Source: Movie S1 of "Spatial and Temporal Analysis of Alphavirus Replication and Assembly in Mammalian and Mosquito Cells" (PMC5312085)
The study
The authors infect mammalian (BHK-15, hamster kidney) and mosquito (C6/36) cells with Sindbis virus, an enveloped RNA virus, carrying fluorescent tags on its proteins. They use live imaging, immunofluorescence and electron microscopy to compare where and when the virus replicates and assembles in the two hosts.

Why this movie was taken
It is the mammalian-cell recording with the dually labelled virus nsP3-eYFP/mCherry-E2, and a companion movie shows mosquito cells with the same virus. Green is nsP3-eYFP, a viral replication protein; red is mCherry-E2, a viral envelope glycoprotein (structural protein). Yellow is overlap of the two colours; grey is the transmitted-light (differential interference contrast) image. Single panel, live cells, 60x oil objective, 37°C. The printed clock (read as min:s) runs from 01:46.8 to 07:15.0 over 164 frames, about 2 s apart on average; its zero point and the time after infection are not stated. Scale bar 10 µm.

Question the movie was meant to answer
Where are the replication protein and the glycoprotein located in living infected BHK cells, how do they lie relative to each other, and how do the labelled structures behave over time?

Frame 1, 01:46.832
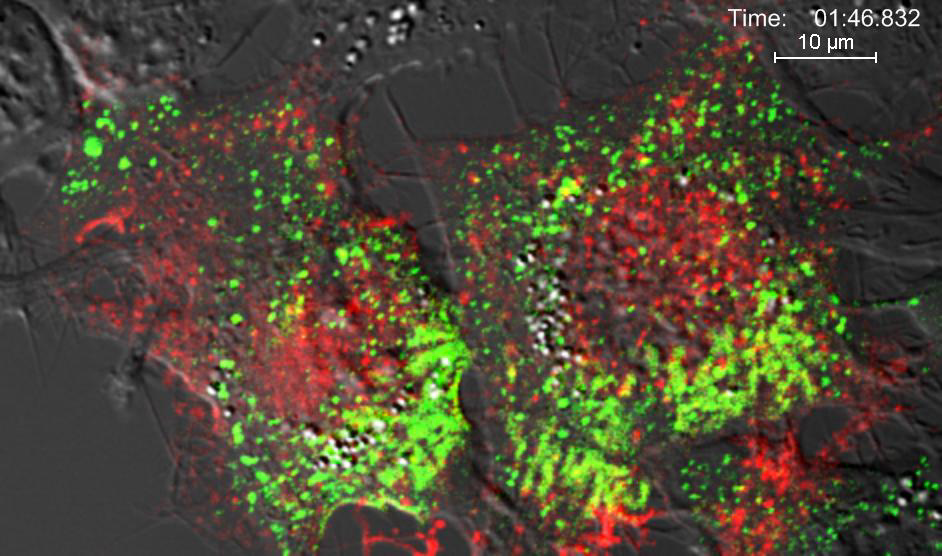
Sindbis virus is running both halves of its life cycle inside these spread, still-attached hamster kidney cells. From other work, nsP3 joins the complexes that copy viral RNA in small membrane pockets (spherules), formed at the plasma membrane and in part taken inside on endosome-derived vacuoles. It also gathers with host G3BP proteins in cytoplasmic granules, so not every nsP3 spot need be making RNA. E2 is translated from a later, subgenomic RNA, travels through ER and Golgi, and reaches the plasma membrane, where nucleocapsids bud.

Both proteins are already abundant, so infection is well past its start. The two large cells hold nsP3 as scattered puncta, many of them free of E2, and as dense, partly striped patches concentrated on one side of each cell. E2 forms a haze with puncta in the cell centre, probably secretory membranes, and also marks cell margins and thin processes, consistent with delivery to the surface. The nsP3 patches contain some E2 overlap, perhaps where replication and budding membranes lie close together, although stacked structures could also overlap in projection.

The recording will test which of these structures stay anchored, which are transported, and whether the two proteins move together.

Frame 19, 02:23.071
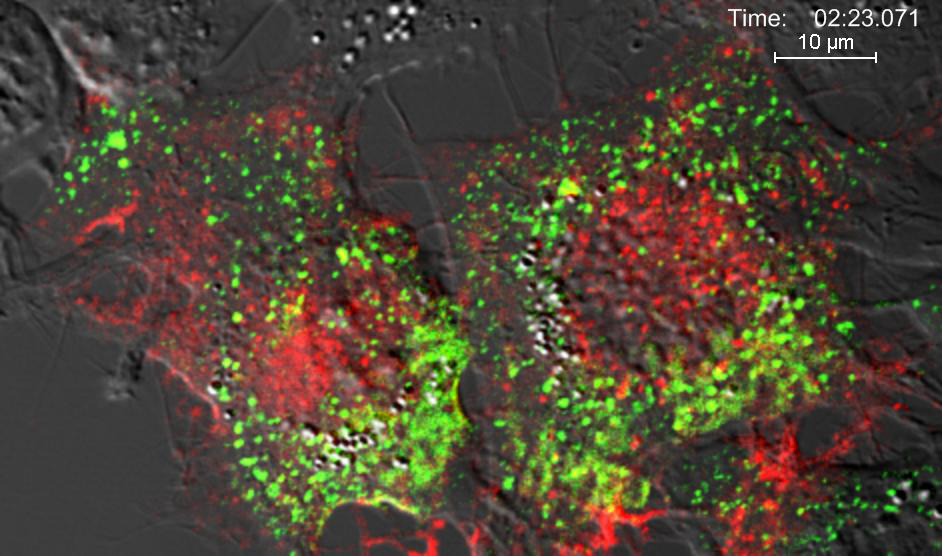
Over these 36 s the infected cells keep their overall layout: nsP3 and E2 hold separate territories while some small nsP3 bodies move. In the outer lobe of the left cell, the largest nsP3 body shifts about 2.5 µm inward and becomes irregular, with most of the displacement in roughly 6 s, while its neighbours rearrange. The E2-rich strand beside it barely moves, so this is not the whole cell sliding. A burst after slow jostling suggests motor-driven transport, or a pull from the moving organelle it rides on. Many nsP3 puncta deeper in the same cell stay almost in place, so mobility is uneven, and I see no clear case of nsP3 and E2 travelling together.

The nsP3 patches keep their positions, but late in the interval their stripes soften and round puncta stand out within them. That abruptness, with E2 brightening in the left cell's centre, probably reflects a small focus change rather than disassembly or new synthesis. If so, the patches are thin layers, perhaps near the plasma membrane.

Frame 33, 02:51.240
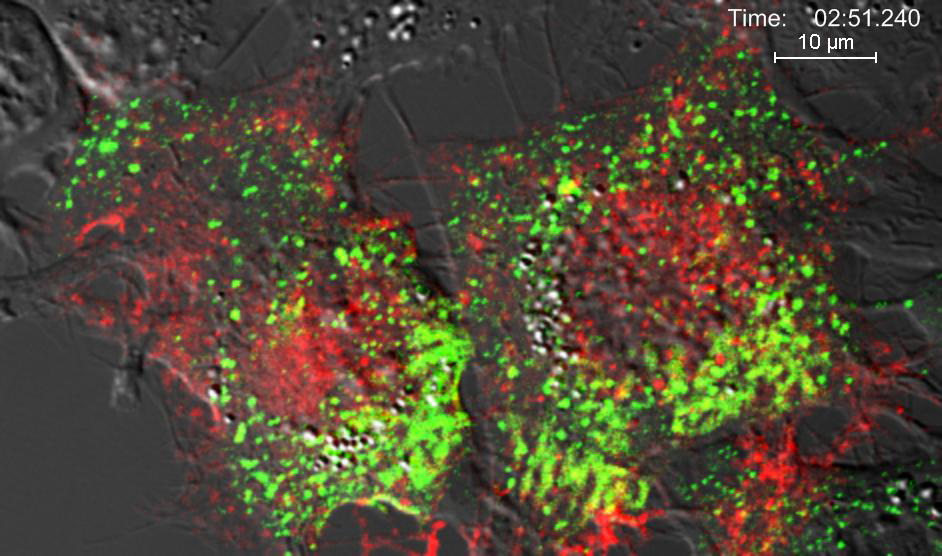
The nsP3 patches are standing structures. In the right cell's patch nearest its neighbour, the stripes fade to a blur by about 02:37, return within about 4 s, and end crisper than before at nearly the same places, roughly 1.5–2 µm apart. Breaking down and rebuilding such a pattern that fast is unlikely. The E2 cloud in the left cell's centre is strong while the patches are soft and weaker when they sharpen, which strengthens the focus explanation and puts the patches at a different height from the secretory membranes.

nsP3 is therefore probably held in a thin layer near the cell surface, perhaps replication complexes lined up along cortical actin or membrane folds; neither is labelled. E2 overlap persists in the stripes, but two membranes this close cannot be separated here.

In the left cell's outer lobe, the large nsP3 body that moved earlier drifts only about 1 µm, back outward, so its transport was a brief episode rather than steady inward traffic.

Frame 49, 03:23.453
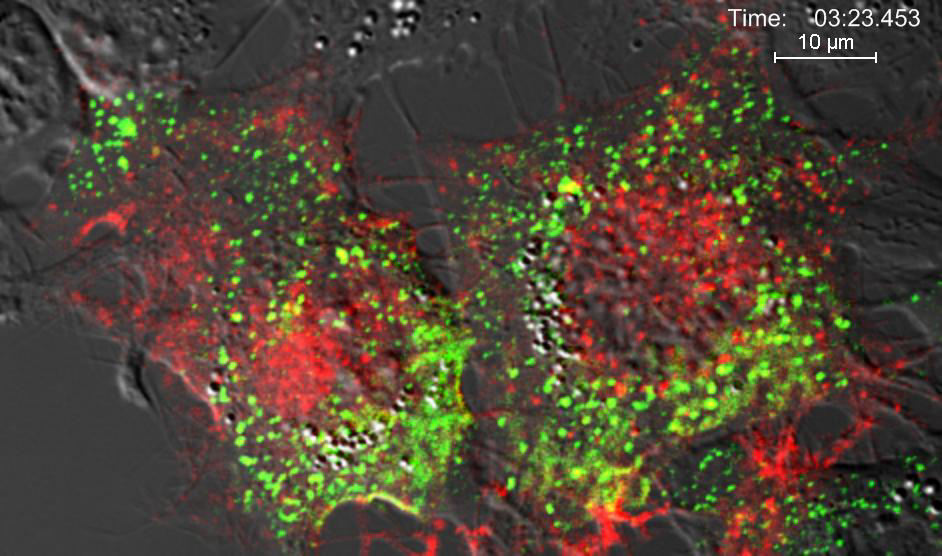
The nsP3 patches hold their striped order for about 26 s, then blur within the next 6 s in both cells at once, as E2 in the left cell's centre brightens. One focus shift explains this better than two cells dismantling their patches together. The shift also separates two nsP3 populations by height: a thin, striped sheet with E2 overlap, and round, separate bodies, many without obvious E2, now standing out where the sheet has blurred. The sheet may be replication membranes at or just beneath the surface; the round bodies could be endosome-derived replication vacuoles or nsP3–G3BP granules, which these tags cannot tell apart.

In the left cell's outer lobe, the large nsP3 body moves again, about 2.6 µm in all, closer to the lobe's nearest edge and sideways toward the cell's main mass. About half of this comes between 02:57 and 03:01; the rest is slow creep. With its earlier inward burst, this suggests intermittent movement in more than one direction, probably by motors, and the E2 strand beside it stays put.

Where the left cell faces its neighbour, a faint E2-positive line now spans a gap of about 3 µm, ending at an nsP3 body on the far side. It shows up as the sheets blur, so focus rather than growth probably revealed it.

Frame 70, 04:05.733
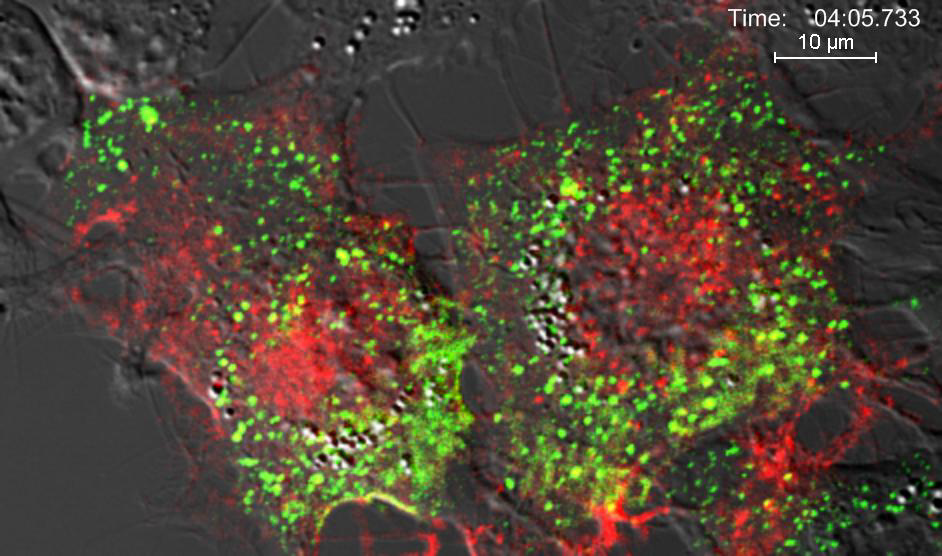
Within one cell, nsP3 bodies differ in how freely they move. In the left cell's outer lobe, the large body keeps the general heading of its last run, along the lobe's edge and toward the cell's main mass, covering about 2.5–3 µm overall. It creeps roughly 2 µm in the first 20 s, stalls for about 16 s, then jumps about 1 µm in the last 6 s, while smaller nsP3 bodies around it regroup. Stop-and-go movement fits intermittent motor transport, or riding on a moving membrane, and neither motors nor tracks are labelled. No separate E2 structure follows it, but its brightest part at times shows signal in both channels, which could be E2 within it or eYFP bleed-through. The E2 strand beside it stays put.

Closer to the E2-rich centre, a tight nsP3 cluster barely moves over the same 42 s, so these bodies are probably tethered or crowded by organelles there.

The right cell's striped patch sharpens slightly near 04:00 in its former place, then softens by 04:06. That partial recurrence again favours a standing sheet drifting in and out of focus.

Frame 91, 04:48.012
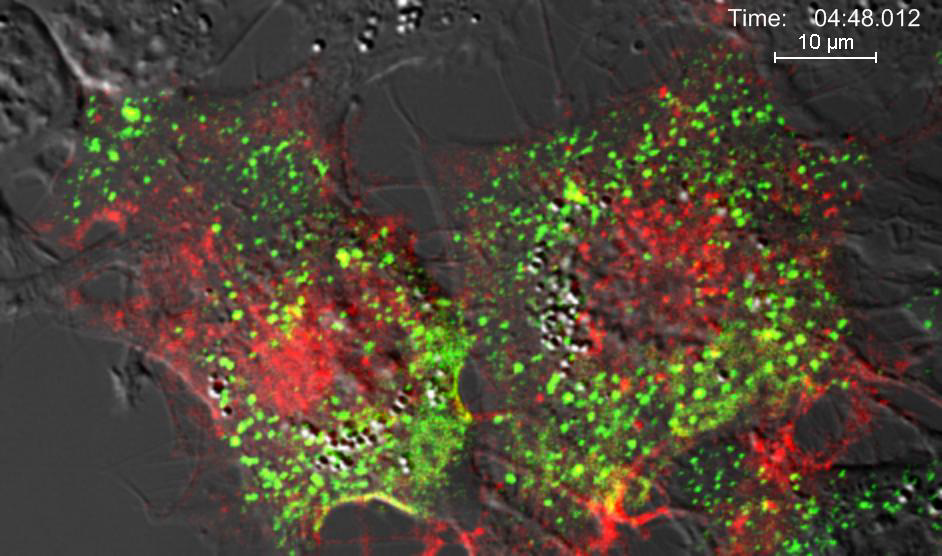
Over these 42 s the infected cells keep nsP3 and E2 in largely separate compartments, each with long-lived members. In the right cell, an E2-rich body without visible nsP3 stays almost in place among the nsP3 bodies beside the cell centre. It could be a stalled secretory or endosomal compartment carrying glycoprotein; at least here, neighbouring nsP3 and E2 structures stay distinct rather than merging.

In that cell's patch, round nsP3 bodies remain recognisable while the surrounding sheet stays diffuse, with no clear return of its stripes.

In the left cell's outer lobe, the large nsP3 body turns back, moving nearly 2 µm toward the margin. Most of this comes in the first 14 s, then it stalls before a last short step. The reversal suggests it shuttles within the lobe. Its E2-channel signal rises, while neighbouring nsP3 bodies show no matching rise.

Where the left cell faces its neighbour, the thin E2-positive process across the gap brightens by more than half but keeps its length of about 3 µm and its nsP3-marked far end. It is therefore filling, or settling into focus, rather than growing. E2 in the left cell's centre and at its margin changes little meanwhile, so the whole E2 signal is not simply rising. It could be a short virus-induced extension, a retraction fibre or a cell–cell bridge.

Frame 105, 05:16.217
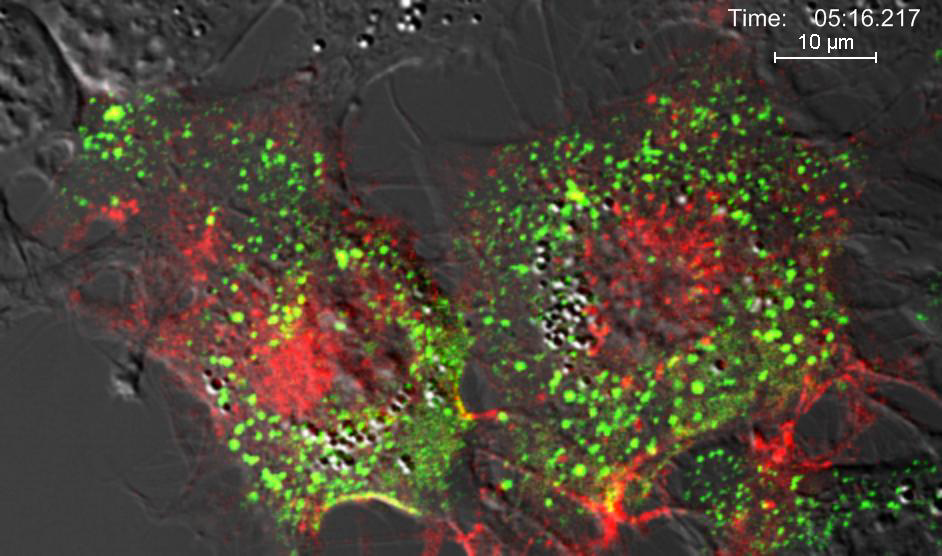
The infected left cell keeps carrying its large nsP3 body outward, this time without a reversal. It moves about 1 µm toward the lobe's margin in the first 10 s, nearly pauses for about 8 s while its outline changes, then advances by roughly another half micrometre. Smaller nsP3 bodies regroup nearby. No separate E2 structure moves with the large one, though its bright core now shows steady two-marker overlap. This lengthens one leg of the stop-and-go movement, probably motor-driven or carried by a host membrane. Below it, the lobe's E2 strand dims and breaks into clumps without leaving its place, so that compartment is remodelling or slipping out of focus.

Closer to the cell centre, a small nsP3 body at the tip of an E2 strand shifts nearly 1 µm and ends elongated, with E2 touching it. The two structures may be in contact, but projection could also align them, so this does not show co-transport.

The E2-positive process between the cells brightens by about 40% more at unchanged length, probably through E2 delivery or focus.

Late in the interval the nsP3 sheets soften in both cells as the left cell's central E2 looks slightly stronger, again consistent with focus. The right cell's E2 streaks around its centre show more clearly, perhaps secretory membranes around or over the nucleus.

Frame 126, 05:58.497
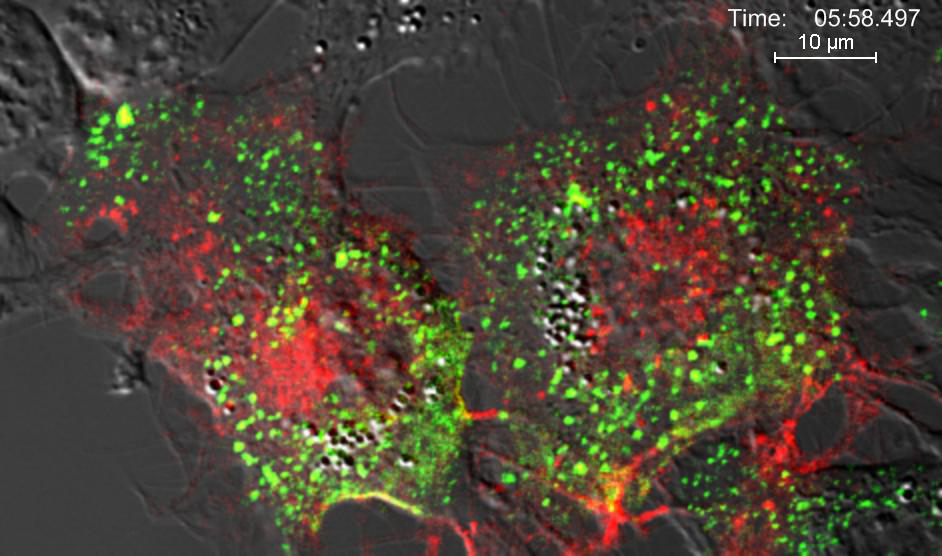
Contact between nsP3 and E2 structures looks temporary in the left cell. The small nsP3 body that ended the last interval elongated against an E2 strand rounds up within about 8 s, drifts about 0.7 µm further by 05:34 and then comes most of the way back. An E2 punctum that had been touching it lies about 1.5 µm away by 05:34, and the E2 strand next to it breaks up into puncta and regroups in a slightly different shape. The two structures therefore do not behave as one unit, which weakens the idea of a stable attachment.

In the outer lobe, the large nsP3 body reverses once more. It pauses for about 14 s, steps about 1 µm back toward the cell's main mass between 05:30 and 05:36, then wobbles and ends about 1 µm from its start. Its two-marker overlap travels with it.

At the edge of the left cell's E2-rich centre, by contrast, nsP3 bodies with E2 overlap hold their places, probably crowded against secretory membranes; overlying E2 haze could also produce that overlap. The nsP3 sheets persist.

The E2-positive process between the cells brightens by nearly 40% again, still about 3 µm long, while other E2-rich margins do not gain. Glycoprotein is probably accumulating there, although slow focus drift onto the process would look similar.

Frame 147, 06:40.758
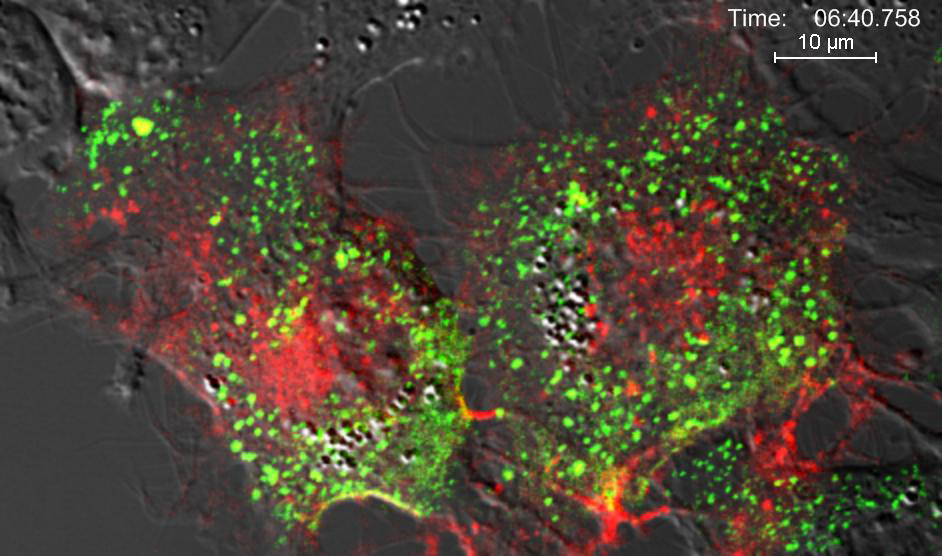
In the left cell's outer lobe, the large nsP3 body makes one of its longer runs back toward the cell's main mass, about 2 µm in all. It pauses for about 6 s, advances steadily over the next 28 s while slowing, then nearly stops and rounds into a more compact shape. Smaller nsP3 bodies stay behind, some lining up near the lobe's margin, so this is not the whole lobe sliding. Motor transport or a ride on a host membrane remains the likely cause; neither motors nor tracks are labelled.

The body carries strong E2-channel signal throughout this run, well above that of the smaller nsP3 bodies around it. The large body may be a mixed compartment, such as a replication vacuole that has also taken in glycoprotein. Because its nsP3 signal is at the display limit, denser nsP3 with eYFP bleed-through could also explain it.

Deeper in the same cell, the small nsP3 body beside E2 puncta and the nsP3 cluster bordering the E2-rich centre stay nearly in place, again suggesting tethering or crowding. The nsP3 sheets persist.

The E2-positive process between the cells gains only a little more and levels off, and the nsP3 body at its far end shows increasing E2 overlap.

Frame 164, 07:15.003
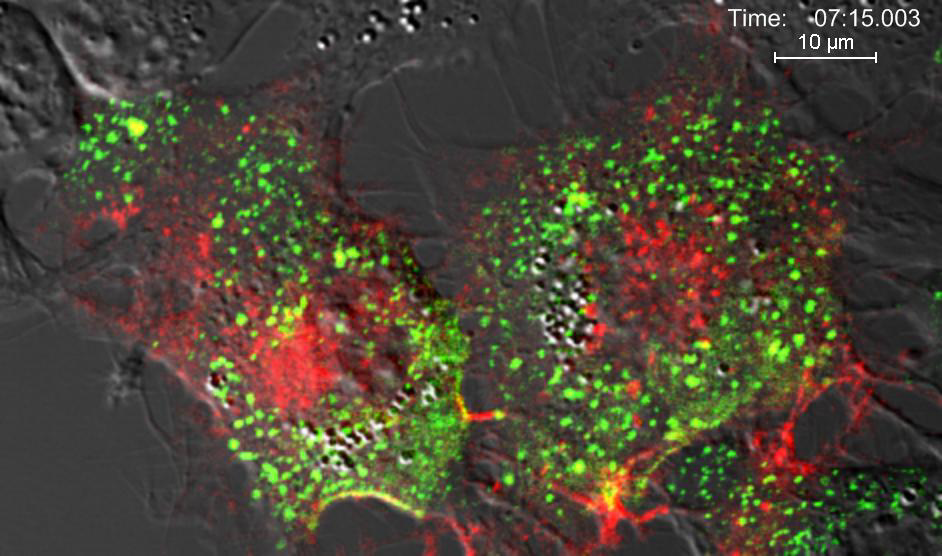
The infected cells end the recording with the same division of labour: long-lived compartments stay in place while peripheral nsP3 bodies jostle. In the left cell's outer lobe, the large nsP3 body moves about 1 µm inward within 6–8 s, stalls for about 10 s, then drifts back toward the margin, finishing only about half a micrometre from its start, still with two-marker overlap. Such a short excursion could be tethered jiggling or a brief motor-driven step. The smaller bodies that had lined up near the margin spread into separate puncta, so that row was not a fixed structure.

The small nsP3 body beside the E2 puncta, the remaining E2 clumps in the lobe and the overlapping cluster bordering the E2-rich centre hardly move. Small E2 puncta appear among the upper nsP3 bodies without a clear nsP3 partner.

Sheets persist as a diffuse layer. The E2-positive process holds its brightness and length, and the nsP3 body at its far end now overlaps clearly with E2. Overall, the two proteins occupy mostly separate structures. Overlap is strongest in the cluster bordering the left cell's centre, the large lobe body and the process tip, and weaker in the sheets and margins; neither spherules nor budding is resolved.

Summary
Infected BHK cells run Sindbis RNA replication, which involves nsP3, and glycoprotein delivery, shown by E2, mostly in separate compartments. From other work, nsP3 joins replication complexes and G3BP granules, while E2 passes through the secretory pathway to the budding surface. Both proteins were abundant from 01:46. nsP3 formed separate puncta and dense, one-sided sheets; E2 filled central membranes, probably secretory, and marked cell margins and processes.

The sheets were striped at 01:46 and 02:51, lost and regained stripes within seconds, and were diffuse from about 04:06 to 07:15. The early recoveries, and the change in the refractile bodies' contrast, favour focus drift; slower remodelling later cannot be excluded. Round nsP3 bodies stood out as the sheets blurred. One large body in the left cell's outer lobe shuttled in 1–3 µm stop-and-go steps and gained E2-channel signal, while bodies near the E2-rich centre hardly moved. A 3 µm E2-positive process between the two cells, faint by 03:23, brightened nearly fourfold by 06:40 without lengthening. The lobe's E2 strand faded and broke into clumps.

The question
The movie answers it partly. nsP3 lies in puncta through the cytoplasm and in sheets; E2 lies in central membranes, small bodies, margins and processes (01:46, 02:51). Most nsP3 puncta lack obvious E2. Overlap is strongest in the nsP3 cluster bordering the left cell's centre and, late on, in the large lobe body and the process tip (05:58, 07:15); the sheets and the left cell's concave edge show it too. Over five minutes the main territories persist, central bodies stay nearly fixed, and peripheral nsP3 bodies move intermittently, with no separate E2 structure clearly travelling alongside. Overlap does not prove a shared membrane, because spherules and budding are unresolved and eYFP bleed-through is not excluded. Organelle identity, infection time and focal height are unknown.

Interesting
1. nsP3 sheets carry stripes 1.5–2 µm apart on one side of each cell (01:46, 02:51). Replication complexes could align along cortical actin or membrane folds. The stripes are clear; the cause is a guess. Test: TIRF imaging with actin, membrane and double-stranded RNA labels, plus actin drugs.

2. The large lobe body's E2-channel signal rises about fourfold while it shuttles, and neighbouring nsP3 bodies show no such rise. It could be a replication vacuole taking in glycoprotein; in Semliki Forest virus, spherules internalised from the surface move along microtubules to acidic organelles (PMC8399458). Clear rise, uncertain meaning, because its nsP3 signal is at the display limit and bleed-through could contribute. Test: single-label controls, endosome markers and correlative electron microscopy.

3. The E2-positive process between the cells brightens at constant length, with no matching gain at other E2-rich margins, and ends at an nsP3 body that comes to overlap with E2. Local E2 delivery or slow focus drift could explain it. Its length fits the short 2–4 µm extensions reported for Sindbis-infected cells better than the long, over 10 µm intercellular ones (PMC5158078); a retraction fibre is also possible. The brightening is clear; its cause and any contact are not. Test: z-stacks over time with actin and tubulin labels, and photobleaching of the process.

